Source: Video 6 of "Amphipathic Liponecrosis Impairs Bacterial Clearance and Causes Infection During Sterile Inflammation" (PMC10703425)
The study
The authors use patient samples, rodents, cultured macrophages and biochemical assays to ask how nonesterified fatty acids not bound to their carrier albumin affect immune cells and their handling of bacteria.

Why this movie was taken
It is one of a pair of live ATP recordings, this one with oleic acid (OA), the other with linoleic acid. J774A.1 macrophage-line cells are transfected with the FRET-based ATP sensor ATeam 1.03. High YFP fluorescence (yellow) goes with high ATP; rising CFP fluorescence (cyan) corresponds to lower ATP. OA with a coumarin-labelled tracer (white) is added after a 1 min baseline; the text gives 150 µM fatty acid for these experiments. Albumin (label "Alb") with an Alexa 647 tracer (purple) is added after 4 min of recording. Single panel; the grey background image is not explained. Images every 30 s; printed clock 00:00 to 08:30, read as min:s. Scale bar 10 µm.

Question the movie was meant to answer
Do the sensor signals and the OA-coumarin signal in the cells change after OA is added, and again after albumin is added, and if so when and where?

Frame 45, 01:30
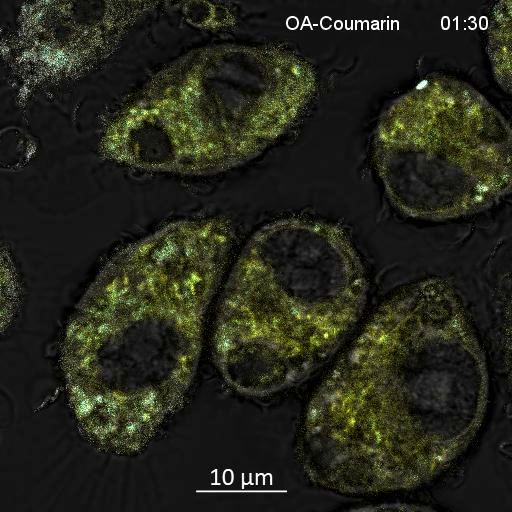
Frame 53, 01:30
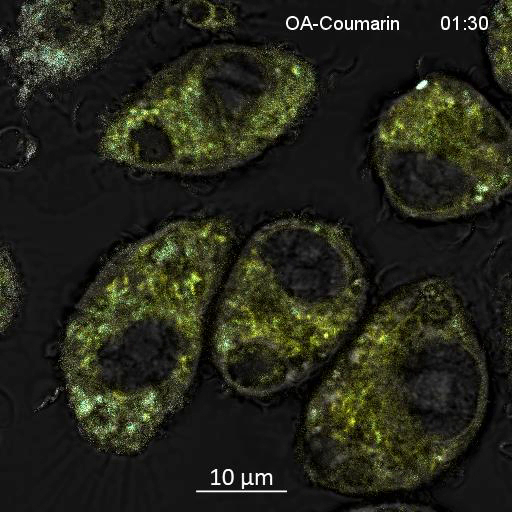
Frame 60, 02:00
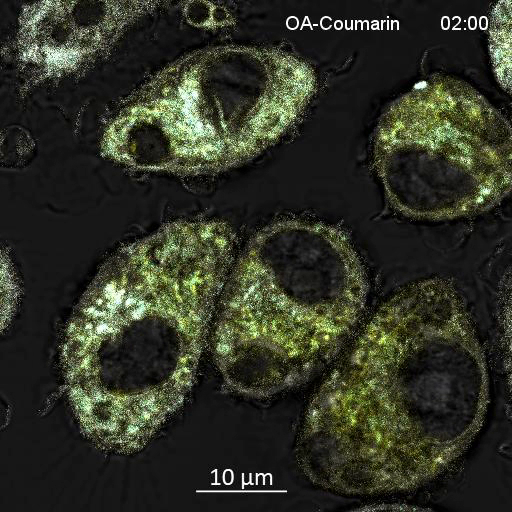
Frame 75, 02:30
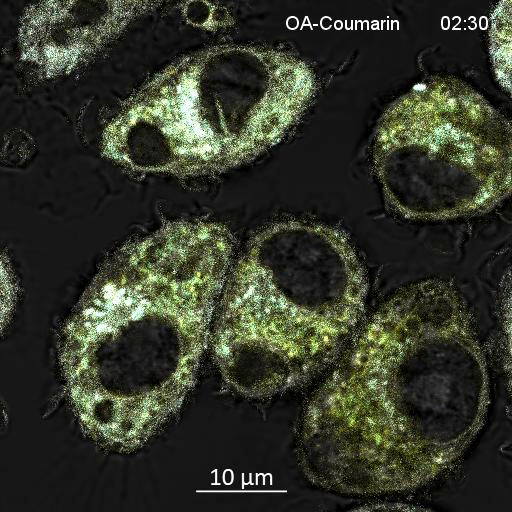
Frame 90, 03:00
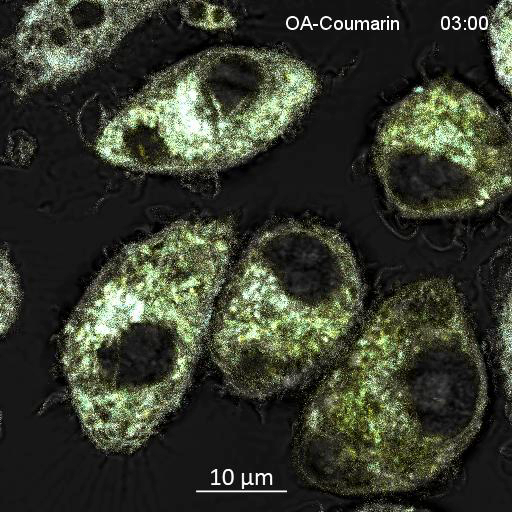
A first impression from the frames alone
The cells that load oleic acid first also seem to empty first. The upper-left cell and its edge neighbour carry the strongest tracer at 01:30, when the main cells hold little. At 04:00 they already look nearly dark, while the spindle, left, middle and right cells keep bright perinuclear patches. Fast exchange in both directions would point to a cell property such as membrane permeability, weak metabolic trapping, or a thinner cell with more surface per volume. It might also reflect the near absence of sensor, that is, an effect of transfection. Both additions arriving from the same side would give the same pattern, although a cell at the far right edge also loaded early.

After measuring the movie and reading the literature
One cell's early emptying is not reliable
One poorly labelled macrophage fills with fatty-acid tracer sooner than its neighbours, but its apparent early emptying coincides with its imaged outline shrinking as albumin arrives, and no difference in emptying can be detected once that is corrected.

The direct tests are missing: there is no focus series, no raw channel, no cell height and no second direction of addition. What follows rests on one image for loading and one for release.

The reader saw a sensor-poor macrophage at the upper left, with a neighbour at the left edge, fill with oleic-acid tracer first and look dark first when albumin came.

The first half holds for one cell. At 01:30 the upper-left cell has 53% of its 03:30 signal; the six sensor-bearing cells have 8-16%. With equal distance from the cell edge it has 41% against 11-28%, clearly ahead of 5 of 6 cells and borderline against the left one. The cause is untested. It is thin-looking, sensor-poor and on the left all at once; loading falls across the field and the dish was unstirred.

The second half is not supported. At 04:00 both named cells (2 of 2) had albumin-filled medium inside their earlier outlines, at 30% and 62% of medium level, and the six sensor-bearing cells had none. Albumin leakage is unlikely for the upper-left cell because the signal falls to 1% by 05:00. Its albumin-excluding area grows from 7262 to 11076 px over that minute, and the edge cell's from 472 to 1243, while the spindle and lower cells change little. So darkness there partly means missing cell, not emptied cell. I infer that the slice moved upward. Ringed granules and wider nuclei in 2 of 4 cells fit; the other two nuclei do not. Real retraction remains possible.

Leaving out albumin-filled pixels and matching edge distance, the upper-left cell keeps 25% (12-48), and its neighbours 16-35%; it differs detectably from none of six. That is a weak test and could miss a moderate difference. The edge cell has too few pixels to judge.

Against my reading, quick loaders still tend to be quick releasers among six sensor-bearing cells: rho -0.81 raw, -0.71 matched (p = 0.11). Resampling pixels gives -0.89 to +0.43. Of four sister movies, three give +0.29, +0.03 and -0.26; the palmitic-acid movie gives -0.80 from four dim cells. A small top cell empties quickly without loading quickly.

The paper's figures plot averages, and its supplement shows this field only before treatment. What is left is one early-loading cell, cause unknown, and a caution: do not use the 04:00 image of Video 6 for per-cell release without a focus control.

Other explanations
(1) Cell property giving fast exchange both ways. For: raw rank correlation -0.90 over nine cells, -0.81 (p = 0.05) over six sensor cells; depth-matched it stays negative, -0.71 (p = 0.11, six) and -0.75 (p = 0.05, seven), and dropping any one cell leaves -0.5 to -0.8. Against: bootstrap over pixels gives -0.89 to +0.43; 3 of 4 other movies show none; UL's release lead is not detected after correction; the small top cell loads at 0.09-0.13 yet keeps only 0.09 and the right cell keeps least of the matched set (0.16) without loading fastest. About 0.12.
(2) Same-side delivery, for uptake. For: load falls with x position (rho -0.85, nine cells); UL's left half leads its right (0.63 vs 0.41); stirring was avoided. Against: spindle halves equal (0.14, 0.14), the right cell's right half leads (0.25 vs 0.09), albumin laterally even at 04:00. About 0.35.
(3) Thin cell, more surface per volume: fits UL's early uptake; height not measurable. About 0.35.
(4) Sensor/transfection. Yellow baseline is low in UL (4.8) and left-edge (2.7) vs 14-27 elsewhere; only two such cells, both on the left. In Video 5 the two least-yellow cells load mid-range, 0.21 and 0.29. About 0.1.
(5) Albumin entering a leaky UL: disfavoured, purple falls from 30% to 1%.
(6) Saturation: 2.1% or fewer pixels clipped at 03:30.

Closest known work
Nearest opened: PMC10703425 (source): same uptake of unbound fatty acid and extraction by albumin, as averages; it gives no cell order. Next opened, in passages: PMC4849650, live BODIPY-C12 tracking in human placenta, differences between cell layers in uptake and esterification; no paired loading and albumin extraction in the same cells. Abstract openings only, not opened: PMC9356138 and PMC11422168 (cell differences in fatty acid uptake in cancer cells), PMC9881404 (single-cell uptake assay in macrophages). Seven searches returned no paper on paired loading and emptying order. Left as new: nothing that this movie supports; one early-loading cell is ordinary variation.

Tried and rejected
Results against my own reading: the load-release ranking stays negative after depth matching; Video 4 points the reader's way; nuclear size supports a focus shift in only 2 of 4 cells, and the flood-fill version leaked in two; UL's corrected interval is wide; Video 5's excluded area also grows after the first albumin image (0.49 to 0.54), so outline growth then is not unique to Video 6, while Videos 2 and 3 shrink and Video 4 grows slightly, 0.37 to 0.38. Also tried: colour unmixing W=R+B-G, invalid where purple is present; albumin lateral gradient, none; leaky UL and saturation, disfavoured.

